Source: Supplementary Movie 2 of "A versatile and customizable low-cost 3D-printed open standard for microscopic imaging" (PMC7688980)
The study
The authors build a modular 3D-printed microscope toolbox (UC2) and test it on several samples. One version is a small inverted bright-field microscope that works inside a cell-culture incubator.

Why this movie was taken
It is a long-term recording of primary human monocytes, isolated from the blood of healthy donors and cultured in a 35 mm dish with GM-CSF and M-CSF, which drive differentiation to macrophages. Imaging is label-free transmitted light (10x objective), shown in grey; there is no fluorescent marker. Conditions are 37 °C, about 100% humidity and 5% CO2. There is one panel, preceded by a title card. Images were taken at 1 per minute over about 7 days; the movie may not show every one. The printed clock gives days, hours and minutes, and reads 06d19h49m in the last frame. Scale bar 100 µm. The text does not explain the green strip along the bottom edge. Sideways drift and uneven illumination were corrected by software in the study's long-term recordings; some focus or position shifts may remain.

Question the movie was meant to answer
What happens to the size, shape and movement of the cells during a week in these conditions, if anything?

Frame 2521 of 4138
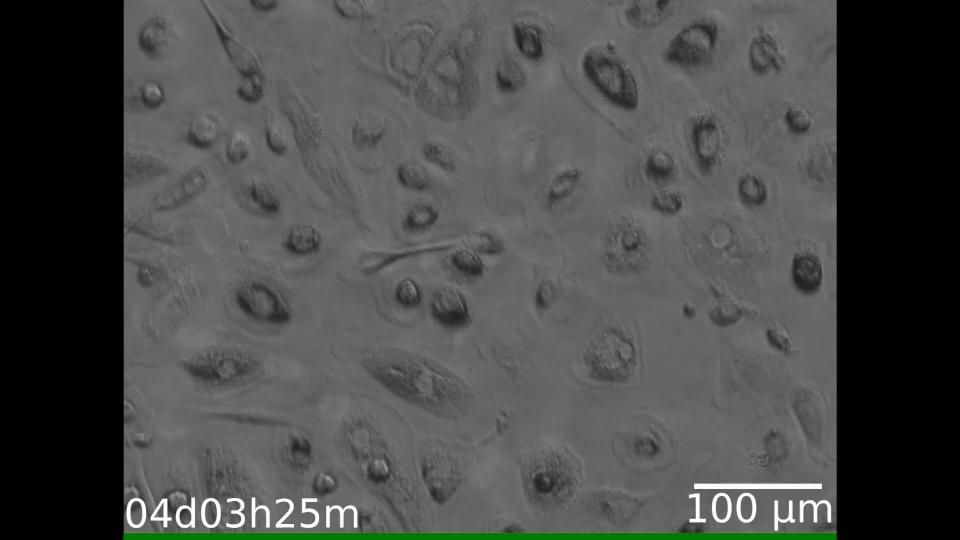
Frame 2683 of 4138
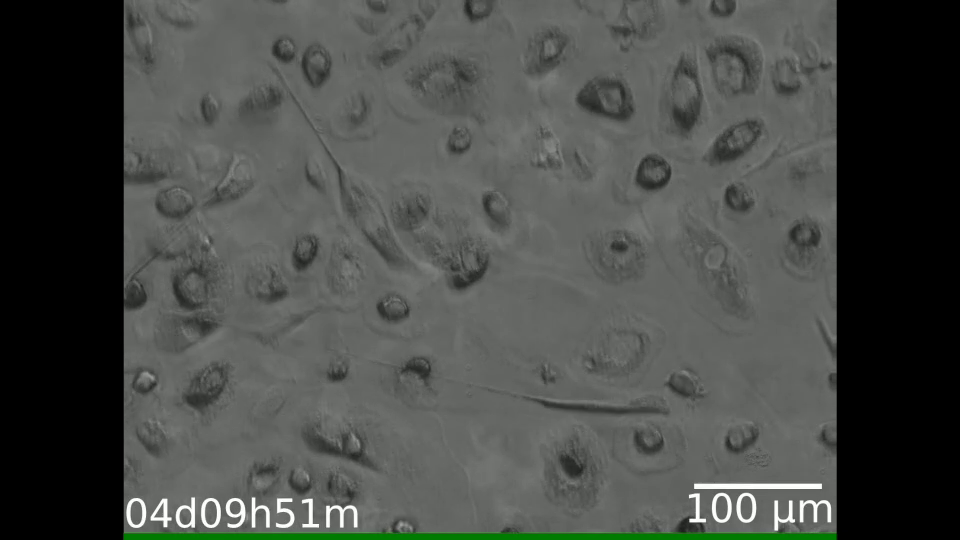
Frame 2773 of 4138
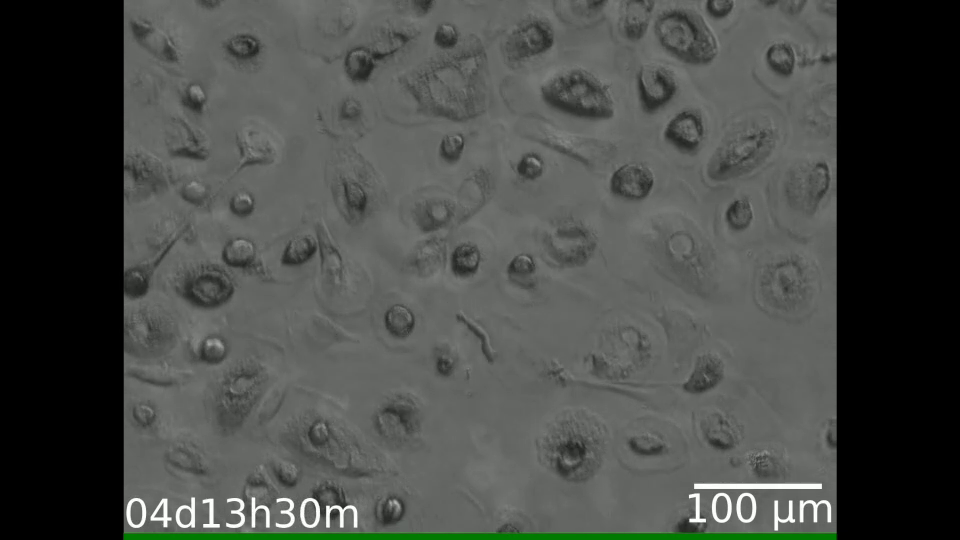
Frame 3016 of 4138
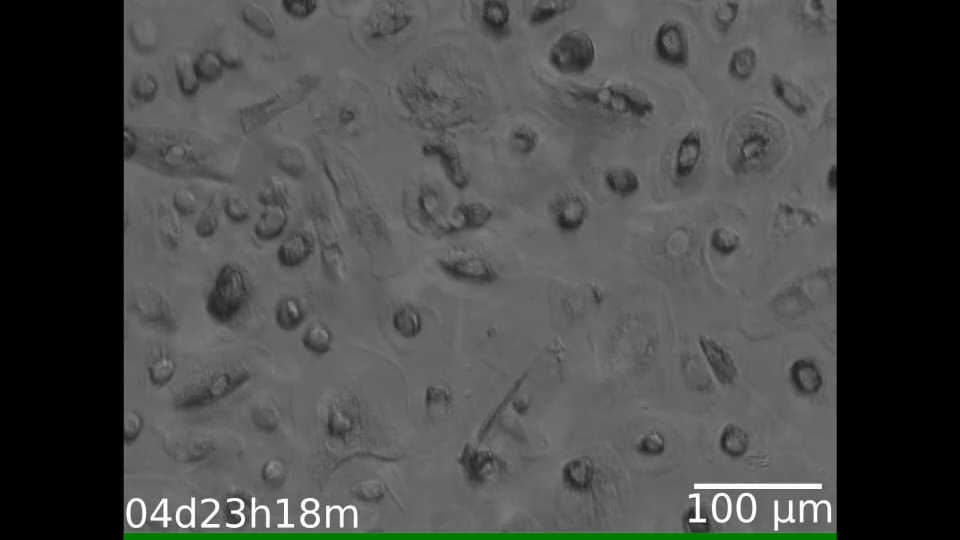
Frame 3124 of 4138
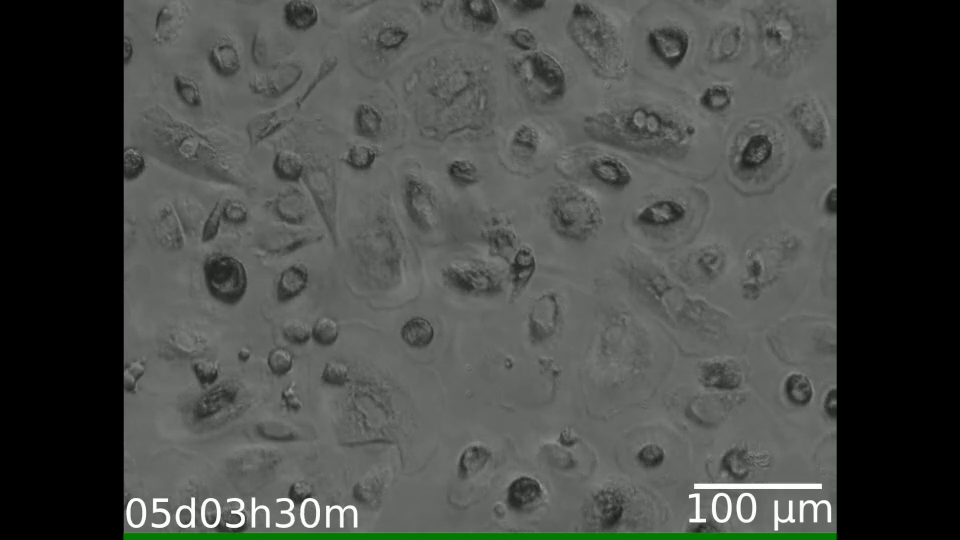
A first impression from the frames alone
Contact between two broad cells precedes one very large ridged cell that later shows two pale nucleus-like bodies: possible fusion product that remains motile. Seen: at 4d02h-4d03h25m a broad cell with two or three pale bodies lies against a disc-shaped cell with separate outlines. From 4d06h30m one large polygonal cell occupies that place, with curved internal ridges through about 5d06h. It smooths to a 105-110 µm oval by 5d16h, narrows to a spindle with two pale bodies by 5d21h, then crawls about 120 µm. The notes describe these steps separately; the linked history is new. Known: human monocyte-derived macrophages can fuse into multinucleated cells. Inference: the ridges could be remnants of a boundary or clustered nuclei, so fusion is possible but was not seen. Overlap, failed cytokinesis or vacuoles are alternatives.

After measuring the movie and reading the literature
Touching macrophages separated instead of fusing
In a week-long film of human monocytes becoming macrophages, two broad cells that seemed to merge on day 4 came apart again, and the larger one was already large, usually with two nucleus-like bodies, about 12 hours before they touched.

What could not be tested comes first: the film has no DNA or membrane label, so neither fusion nor nuclear number can be shown. Everything here rests on one pair of cells and one visitor in one movie, seen every 17 min.

The first reader saw a broad macrophage against a disc-shaped one at about 4d02h, then a very large ridged cell in the same place, and asked whether they had fused. They did not form a lasting fusion. The border between them is clear in 20 of 20 sampled frames at 2430-2563. It becomes thin or broken at 2570-2633. The neighbour is then separate in 10 of 10 frames at 2640-2703, and later spreads into a disc again. This is the refutation the first reader specified.

The large cell did not need the contact to become large. Its hand-drawn area was about 2500-3300 um2 before, 2700-3200 during and 2900-3100 after (rescaled). It did grow later, to 3600-4400 um2, with the disc neighbour still apart at 2976; the cause is unknown. Two pale bodies were already visible in 6 of 11 sampled frames in the 12 h or so before contact, in 5 of 12 afterwards and in 11 of 12 later on. They persist to frame 3788. The history of one cell from polygon to oval, spindle and triangle is otherwise right.

The strong curved ridges around 5d06h are the border of a small cell that arrives at 3144-3158, indents the large cell, lies within its outline for about 4 h and is off by 3326. It then moves away. Whether it was under, over or wrapped is untested. Fainter ridges at 3060-3137 came before it and remain unexplained.

Where the two pale bodies came from is open. Three broad cells overlap at 1891-1947, and one then shows a second pale region and a larger outline. But neighbours round up or thin out in the same window, so an earlier fusion is only possible. An automatic count of pale bodies failed its control.

The passages and figures of the paper that I saw report growth, elongation, apoptosis and a rare division, not fusion. A review of live osteoclast imaging already describes cells that collide and detach, with fusion rare. Movie 1 is too short to test repetition.

Conclusion: the cell and its history are real, the proposed fusion is not supported, and the main ridges come from a second transient contact. Interest is low.

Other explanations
1. Lasting fusion with the disc cell at 4d02h-4d06h. For: long broad contact, large cell in the same place, thin border at 2570-2633. Against: neighbour leaves; no area step. Probability 0.03.

2. Earlier fusion at about 3d02h-3d05h (frames 1891-1947). For: three broad cells overlap; one cell shows one clear pale body at 1884-1933 and a second pale region from 1947; its outline goes from about 1700 (1940) to 2700 um2 (1947). Against: partners' fates are ambiguous; dark rounded cells appear beside it at 1947-1968 and may be the second broad cell, and a faint disc at 1961-1975 may be the third. Untested. Probability 0.25.

3. Failed division, or two nuclei from the start. For: the paper reports a rare division. Against: no rounding of this cell in the sampled frames from 1870; only one pale body clear before 1947. Probability 0.25.

4. The pale bodies are not nuclei (vacuoles, thin areas). For: no DNA label; 13 of 35 frames do not show two; extra pale patches come and go. Against: 11 of 12 frames at 3340-3648 show two sharp bodies. Probability 0.3. 

5. The remaining 0.2 across 2-4 is undecided. For the day-5 visitor: crawling under or over 0.8, true internalisation and release 0.2; bright field cannot separate them.

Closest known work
Nearest: PMC7554939 (opened, passages read), a review. In live imaging of osteoclast cultures, mononuclear cells migrate, collide with and detach from others and very rarely fuse within minutes; multinucleated cells can surround a mononuclear cell; binucleate cells may come from cytokinesis. Same: contact followed by detachment. Differs: RANKL-driven osteoclasts, not GM-CSF/M-CSF macrophages. Left as new: only one label-free example in another culture.

PMC6221100 (opened, passages): time-lapse of human osteoclasts; fusion by broad contact 45%, phagocytic cup 43%, from top 5.2%. Same: contact geometries. Differs: those events ended in fusion.

PMC9035892 (opened, passages): review of giant cells and inducing cytokines.

PMC9986822 (opened, passages): human giant cells made with IFN-gamma, IL-4 or RANKL; no comparable movie in the passages read.

PMC8325834 (opened, passages): leukocytes engulfed by non-macrophage hosts; a distant parallel to the visitor.

PMC9223484 and PMC11600601 appeared in searches and were not opened.

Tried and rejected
An automatic pale-body counter gave 2-3 peaks in cells with one clear pale body, 0-2 in the disc cell and 3-8 in the large cell; it failed its own control and was dropped. The by-eye count replaces it, without blinding or a second scorer. The first area scale (164 px per 100 um) was wrong. An earlier draft said the cell was large and two-bodied at least a day before contact and that the visitor sat inside for 6-7 h; the frames support about 12 h and about 4 h. Tracking the overlapping cells at 1891-1975 did not settle which one left. Movie 1 is too short.

